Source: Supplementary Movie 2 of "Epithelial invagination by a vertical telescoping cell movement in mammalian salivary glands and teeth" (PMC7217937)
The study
The authors use mouse embryo explants, fixed and live, to ask how the epithelium of early salivary gland and tooth placodes bends inwards, looking at cell shape, cell arrangement and the behaviour of individual cells.

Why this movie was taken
It is part of the live description of single cells in the untreated submandibular salivary gland placode. Explants came from E11.25 mT/mG embryos with tamoxifen-inducible Cre, so only scattered cells carry membrane GFP (shown here in grey, presumably the GFP channel); unlabelled cells are dark. The view is listed as en face (top), by confocal microscopy with a 63x objective. The stated interval is 30 min with 10 frames, but this file has 12, so the total time is unsure. No clock or scale bar is visible. The paper's text and its movie list disagree on numbering (the text calls Movie 2 a side view); the frames look more like a top view. The placode centre is not marked.

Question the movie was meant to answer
How do the outlines of individual placode epithelial cells behave over time, and does any activity at their edges have a preferred direction?

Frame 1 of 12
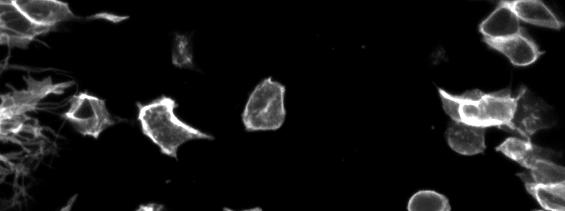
The submandibular placode is a patch of thickened oral epithelium at the start of invagination. Its cells are packed against one another and supported by a basal lamina over mesenchyme, and each cell must bend or move the sheet without losing its neighbours. In many epithelia, invagination comes from apical constriction and wedging; the alternative is that cells crawl over one another by actin-driven protrusions. Mosaic membrane GFP isolates single outlines, so the dark space is probably mostly unlabelled tissue, and protrusions normally hidden in a crowded sheet become visible.

The labelled cells already differ in state. One cell is concave-sided, with bright corners and a tapered process reaching toward a more compact, isolated neighbour in mid-field. That process could be a leading protrusion, or merely a corner drawn out between unseen neighbours. The smaller cell beside it is angular, and fine threads span the gap to a frayed, branching mass at the tissue edge; these may be mesenchymal or flattened cell processes, or basal extensions caught in the optical section. On the opposite side, cells are mostly smooth-edged and clustered, though one has a pointed extension.

A single frame shows shape, not motion, and with the placode centre unmarked, no direction can yet be called centripetal.

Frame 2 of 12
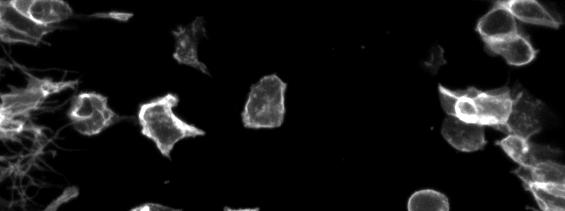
The placode cells remodel their edges within one interval while mostly holding their places, as expected of a sheet that is active but still cohesive. The concave-sided cell has pulled in the tip of its tapered process, which is now shorter and broader-based, while its body and other corners stay put. That favours a dynamic protrusion over a fixed corner, probably actin extension followed by retraction, although unseen neighbours could also have reshaped it. The small angular cell beside it has lost its sharp lateral corner and rounded on that side, yet keeps a thin process toward the concave cell. Release of an anchored corner, letting the contractile cortex round that side up, could explain this; in other cells, partial loss of adhesion triggers actomyosin-dependent rounding (PMC10165398). A change in the level sectioned is the alternative.

Nearby, a faint cell now shows a larger, ragged outline with a trailing point, either spreading or entering the focal plane. The isolated mid-field cell hardly changes, so activity varies between cells. The opposite cluster keeps its contacts and edges slightly toward mid-field, too little to call migration. One retraction does not establish a preferred direction.

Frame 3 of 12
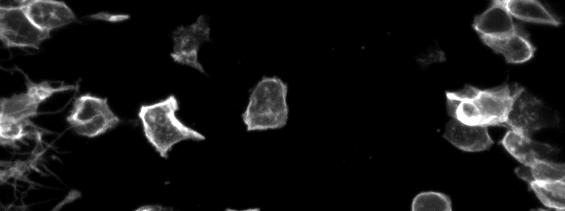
The placode cells keep remodelling their corners and fine processes while their bodies hold position, so edge activity still outpaces any net movement. The small angular cell sharpens at its two ends, one facing the tissue edge and one facing the concave cell, and raises a short spike between them, but the side that rounded up stays round. Its thin link toward the concave cell fades. The lost corner has therefore not been rebuilt; new points form elsewhere, as if the cell were anchoring at other sites, perhaps to unlabelled neighbours. A curved membrane persists inside this cell's outline, perhaps a pocket around an unlabelled neighbour or an overlapping labelled cell.

At the tissue edge, the branched cell's processes rearrange within the interval: its blunt extension thins, and nearby threads change course. This suggests rapid turnover of actin-supported protrusions, although threads could also enter or leave the section. The concave cell's process barely changes.

In the opposite cluster, the pointed extension toward mid-field shortens and blunts, and the cells around it do not continue their earlier inward shift, so that was not sustained migration. Projections lie on several sides, with no established directional bias.

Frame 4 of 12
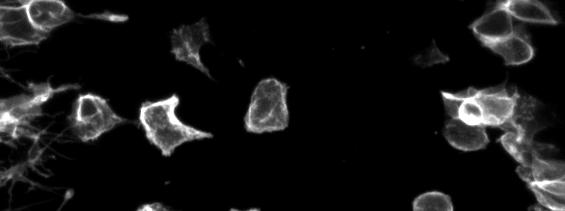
The placode cells now extend several processes in the same interval, and for the first time those on opposite sides mostly point toward mid-field. The concave cell's tapered process lengthens again and sharpens while its rear corners stay in place. The faint cell above draws out its trailing point, and the small angular cell regrows a tapered corner toward the concave cell. From the other side, the bright cluster's pointed extension re-extends toward mid-field after blunting in the last frame. This extend-and-retract cycle in near-stationary cells fits actin-driven protrusion, probably anchored by adhesion to unlabelled neighbours, although pulling by those neighbours remains possible.

If the placode centre lies in mid-field, this bias would be centripetal, but one interval is weak evidence. The compact mid-field cell sends out no comparable process. The small cell's inner membrane loop becomes smaller and more angular, so that pocket or overlap is changing too. At the tissue edge, the fine threads still reorganize in several directions.

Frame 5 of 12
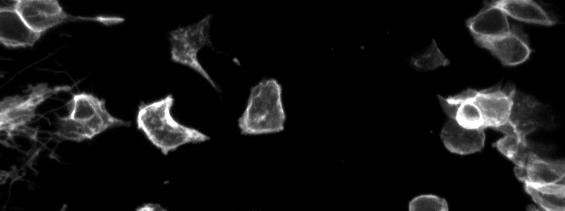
The placode cells keep probing with their edges while holding position, and the bias toward mid-field only partly persists. The faint cell shows it best: its trailing process lengthens and thickens at the base while its body stays put, so this protrusion has grown across successive intervals. The concave cell's process merely holds its length, and the bright cluster's pointed extension thins to a faint tip. Labelled cells on both sides shift the same way by a similar small amount, which is probably sample drift rather than migration.

The compact mid-field cell, quiet until now, narrows at one end and widens at the other, drawing out a corner toward the concave cell. Its own contractility or changing contacts with unlabelled neighbours could do this. The small angular cell keeps its tapered corner but also spreads thin membrane on the opposite side, toward the tissue edge, so protrusion is not strictly one-way. There, the branched processes realign and long fine threads appear, through growth or entry into the section.

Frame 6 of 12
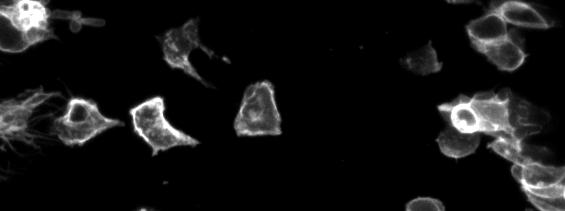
The placode cells keep their mid-field-facing processes while reshaping other edges, but membrane also persists on sides facing away, so persistence alone does not single out one direction. The small angular cell pulls in only the outer fringe of the thin membrane it spread toward the tissue edge; most of that lamella remains and becomes more sharply bordered. Its tapered corner toward the concave cell also stays, making the cell teardrop-shaped, and its inner loop is rounder. The concave cell's upper corner blunts and its inward curve flattens, while its process remains. The faint cell keeps its process too, and a thread on its mid-field side thickens into a second one, perhaps by growing or by entering the section. Adhesion to hidden neighbours could hold several of these extensions at once. All bodies again shift together, consistent with drift.

Beyond the faint cell, one corner cell changes abruptly, becoming bright and full of rounded membrane profiles, while its long process looks beaded and separated. That suggests blebbing, possibly early death, though division or a focal change cannot be excluded. The fine threads at the tissue edge thin out.

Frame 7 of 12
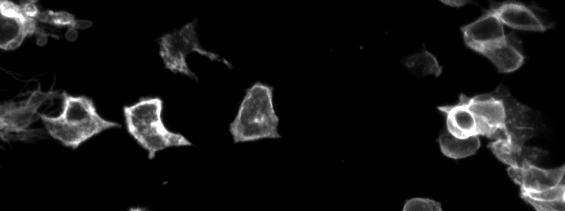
The placode cells now redistribute their protrusions, which shows that even mid-field-facing processes are not fixed. The faint cell pulls back much of the trailing process it had built over several intervals, while its second process becomes a longer, continuous arm toward mid-field. Shortening one while extending the other suggests that local actin assembly or adhesion shifted between sites, although a tilt through the focal plane could contribute.

The small angular cell keeps its tapered corner toward the concave cell but draws the thin membrane on its tissue-edge side out into a sharp opposite corner, farther than the shared drift. A smooth concave arc joins that corner to its body, as if the membrane were held taut around a hidden neighbour, and its inner loop turns angular again. The compact mid-field cell stays narrow at one end while the corners of its wide end sharpen. This is still shape change without clear migration.

In the opposite cluster, the dark interior of a bright ring-shaped cell nearly doubles in area; a swelling vacuole, or labelled membrane wrapping an unlabelled cell, could do this. The corner cell's process now bears several rounded bodies, strengthening the case for blebbing or fragmentation.

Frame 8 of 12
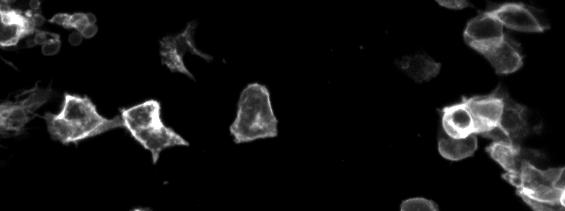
The placode cells turn over their processes again, and the small angular cell now reaches its neighbour. Its tapered corner toward the concave cell broadens into a faint, sheet-like arm that meets or overlaps that cell's rear corner, while the sharp corner on its tissue-edge side blunts and dims. This probably reflects a lamella spreading over or beneath a neighbour, though a change in focal level could also reveal it; apparent contact does not prove a junction.

Other mid-field-facing processes do not persist: the faint cell shortens its new arm, leaving a separate speck near the former tip, and the bright cluster loses its pointed extension. The concave cell keeps its process but lengthens a sideways tail, and the compact cell rounds its narrow end while holding the flared corners opposite. Direction therefore remains unsettled.

The corner cell's rounded bodies enlarge and multiply into hollow, membrane-bound profiles, making blebbing and probable death more likely than division.

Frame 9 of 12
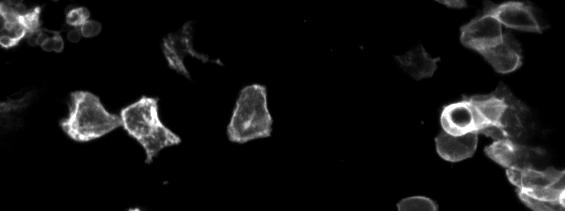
The small angular cell now appears to move its body, not just its edges, toward mid-field. Its tissue-edge side pulls in while the broad arm laid out last frame becomes a short neck still meeting the concave cell, and the body advances although the neighbouring cells drift slightly the other way. Extension, attachment and then rear retraction resemble a crawling cycle, probably driven by actomyosin contraction at the rear, where membrane signal is now thick and folded. The inner loop gives way to one larger compartment. The tissue-edge branches nearly vanish, so a focal change may exaggerate the advance.

The faint cell's arm again reaches toward mid-field, ending where the separate speck lay; that speck was probably its still-attached tip rather than a shed fragment. The concave cell slightly shortens its process, so protrusion is not synchronized. One advancing cell supports directed motility, but does not establish it for the sheet.

The corner cell keeps its hollow rounded profiles, consistent with continuing death.

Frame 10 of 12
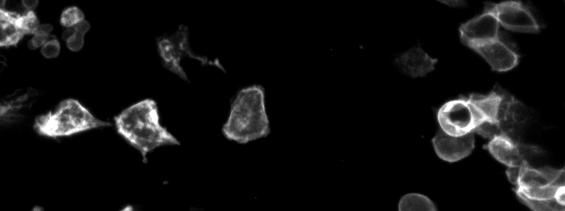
The small angular cell reverses its advance, so the crawling cycle I proposed last frame did not continue as directed migration. Its body shifts toward the tissue edge, well beyond the slight drift its neighbours share, and its broad neck thins to a pointed strand that no longer meets the concave cell. The earlier contact was either a releasable attachment or only an overlap. The tissue-edge end becomes a bright, ragged-fringed mass, probably ruffled or piled-up membrane with actin-driven protrusion at the former rear. The tissue-edge threads faintly reappear, so a focal shift may contribute to both the advance and its reversal.

The concave cell fills out on the side facing the retreating cell, while its sideways tail thins and its mid-field process stays. The faint cell keeps its arm, now beaded with a bright end, and its trailing point. Protrusions toward mid-field thus recur without producing sustained movement. In the opposite cluster, the ring-shaped cell's dark interior widens again, by roughly a third to a half, beside a dimmer crescent inside the same outline. The corner cell's rounded bodies rearrange, with two now joined, consistent with continued blebbing.

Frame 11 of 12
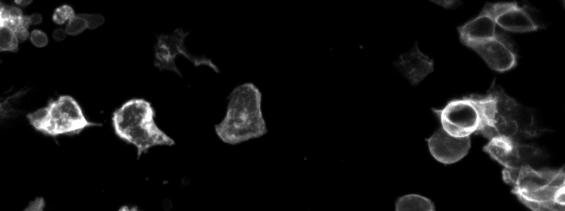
The placode cells again send processes inward from both sides while their bodies make no inward progress, so the recurring bias lies in edge activity rather than displacement. The bright ring-shaped cell in the opposite cluster shows a fine point toward mid-field like the one lost from that corner earlier, and its dark interior enlarges further. The faint cell's arm becomes smoother and less beaded as its trailing point fades.

The small angular cell stops retreating and moves only with the shared drift. Its tapered neck collapses into a bright, blunt corner bearing only a thin, filopodium-like thread, while a dimmer pointed flap spreads toward the tissue edge. Actomyosin contraction probably withdrew the broad arm, leaving its thin core. The concave cell rounds its rear and bends in sharply on its mid-field side, with its process blunter and ragged; the compact cell narrows at one end above a flared opposite end. Cortical tension or pressure from hidden neighbours could cause both changes.

The corner cell's rounded bodies separate and rearrange, still consistent with blebbing or fragmentation.

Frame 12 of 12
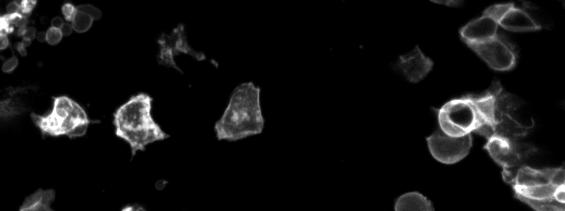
The placode cells end the movie still remodelling their edges, with no lasting advance toward mid-field. The small angular cell withdraws part of the flap it spread toward the tissue edge and fills out opposite, where a dim rounded lobe appears beside its fading thread. This may be cortical contraction at one end pushing cytoplasm and membrane toward the other, or a lamella; an overlapping neighbour is also possible.

The concave cell opens its mid-field indentation into a straighter side with a sharp upper corner, while its process shortens. The faint cell's arm thins until its tip looks isolated again, as happened before it reappeared, so detachment is doubtful. The ring-shaped cell's fine point also shortens and its interior stops enlarging, and the compact cell becomes more triangular.

Across the movie, mid-field-facing processes differ in lifetime: the concave cell has kept one in every frame, now at its shortest, whereas others came and went within a few intervals. That is compatible with centripetal protrusion, yet the unmarked centre and few cells leave the direction unproven in this view alone. The corner cell's rounded bodies multiply, supporting fragmentation and probable death.

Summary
Early salivary placode cells must change shape and position without breaking the sheet. In salivary placodes, peripheral cells are reported to climb over central neighbours with apical, centripetal protrusions, pushing them downward (PMC9742543). Actin, myosin and adhesion are not labelled here. If the stated 30-min interval holds, the movie lasts about 5.5 h. The labelled cells kept reshaping their edges without moving inward; most change of position was shared drift, and cells on opposite sides ended, if anything, slightly farther apart. The concave cell kept a mid-field-facing process in every frame, shortest at the end. At 1.5 h (frame 4), several cells on both sides pointed processes toward mid-field. By 3 h (frame 7), the faint cell had lengthened a second process while shortening its first. The small angular cell laid a broad arm against the concave cell (3.5 h), advanced (4 h), then reversed and lost contact (4.5 h), so its crawl-like step was not sustained. The compact cell tapered opposite flared corners. From 2.5 h, a corner cell broke into rounded, membrane-bound bodies, probably dying. The tissue-edge threads faded almost completely between frames 3 and 9, far more than cells elsewhere, so the section there probably changed level and may exaggerate the angular cell's moves.

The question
The movie answers this partly. Individual outlines are clearly dynamic: processes extend, retract and shift between sites while most cell bodies stay near their neighbours (frames 1, 4, 7, 9 and 12). A preferred direction is supported by the concave cell's lasting process, the faint cell's arm from frame 6, the angular cell's recurring corner and the inward points from both sides in frame 4. Against it, the angular cell extends the opposite way in frame 7 and retreats after frame 9, the concave cell keeps a sideways tail from frame 7, and the compact cell sends out little. The paper's caption calls this a top view showing centripetal apical protrusions. Its companion side view shows two cells on one slope of the dish whose arrowed processes point toward the deepest part. Their spacing matches the angular and concave cells, so mid-field probably is centripetal, but I could not match the remaining cells. The bias is therefore likely, in edges rather than bodies, and rests on few cells.

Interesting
First, the ring-shaped cell in the opposite cluster enlarges around a dark interior, whose area grows roughly fivefold from frame 4 to frame 11 and then levels off, beside a dim crescent. It could be a swelling vacuole, a rounding cell, or a labelled cell wrapping or engulfing an unlabelled one. Hours of enlargement without visible division make simple mitotic rounding less likely. Nuclear, lysosomal and all-membrane (tdTomato) imaging in z-stacks would separate these.

Second, the corner cell fragments beside cells that remain active. Death is likely, but its cell type and cause, whether developmental or from culture, light or recombination, are unknown. Caspase and annexin V reporters, compared with unimaged and Cre-negative explants, would test this.

Third, the concave cell becomes more speckled within its outline from about frame 5, whereas the compact cell shows no steady trend. This could mean endocytosis, surface ruffling or a grazing section; my confidence is low. Endosome markers, F-actin imaging and finer z-sampling would distinguish them.

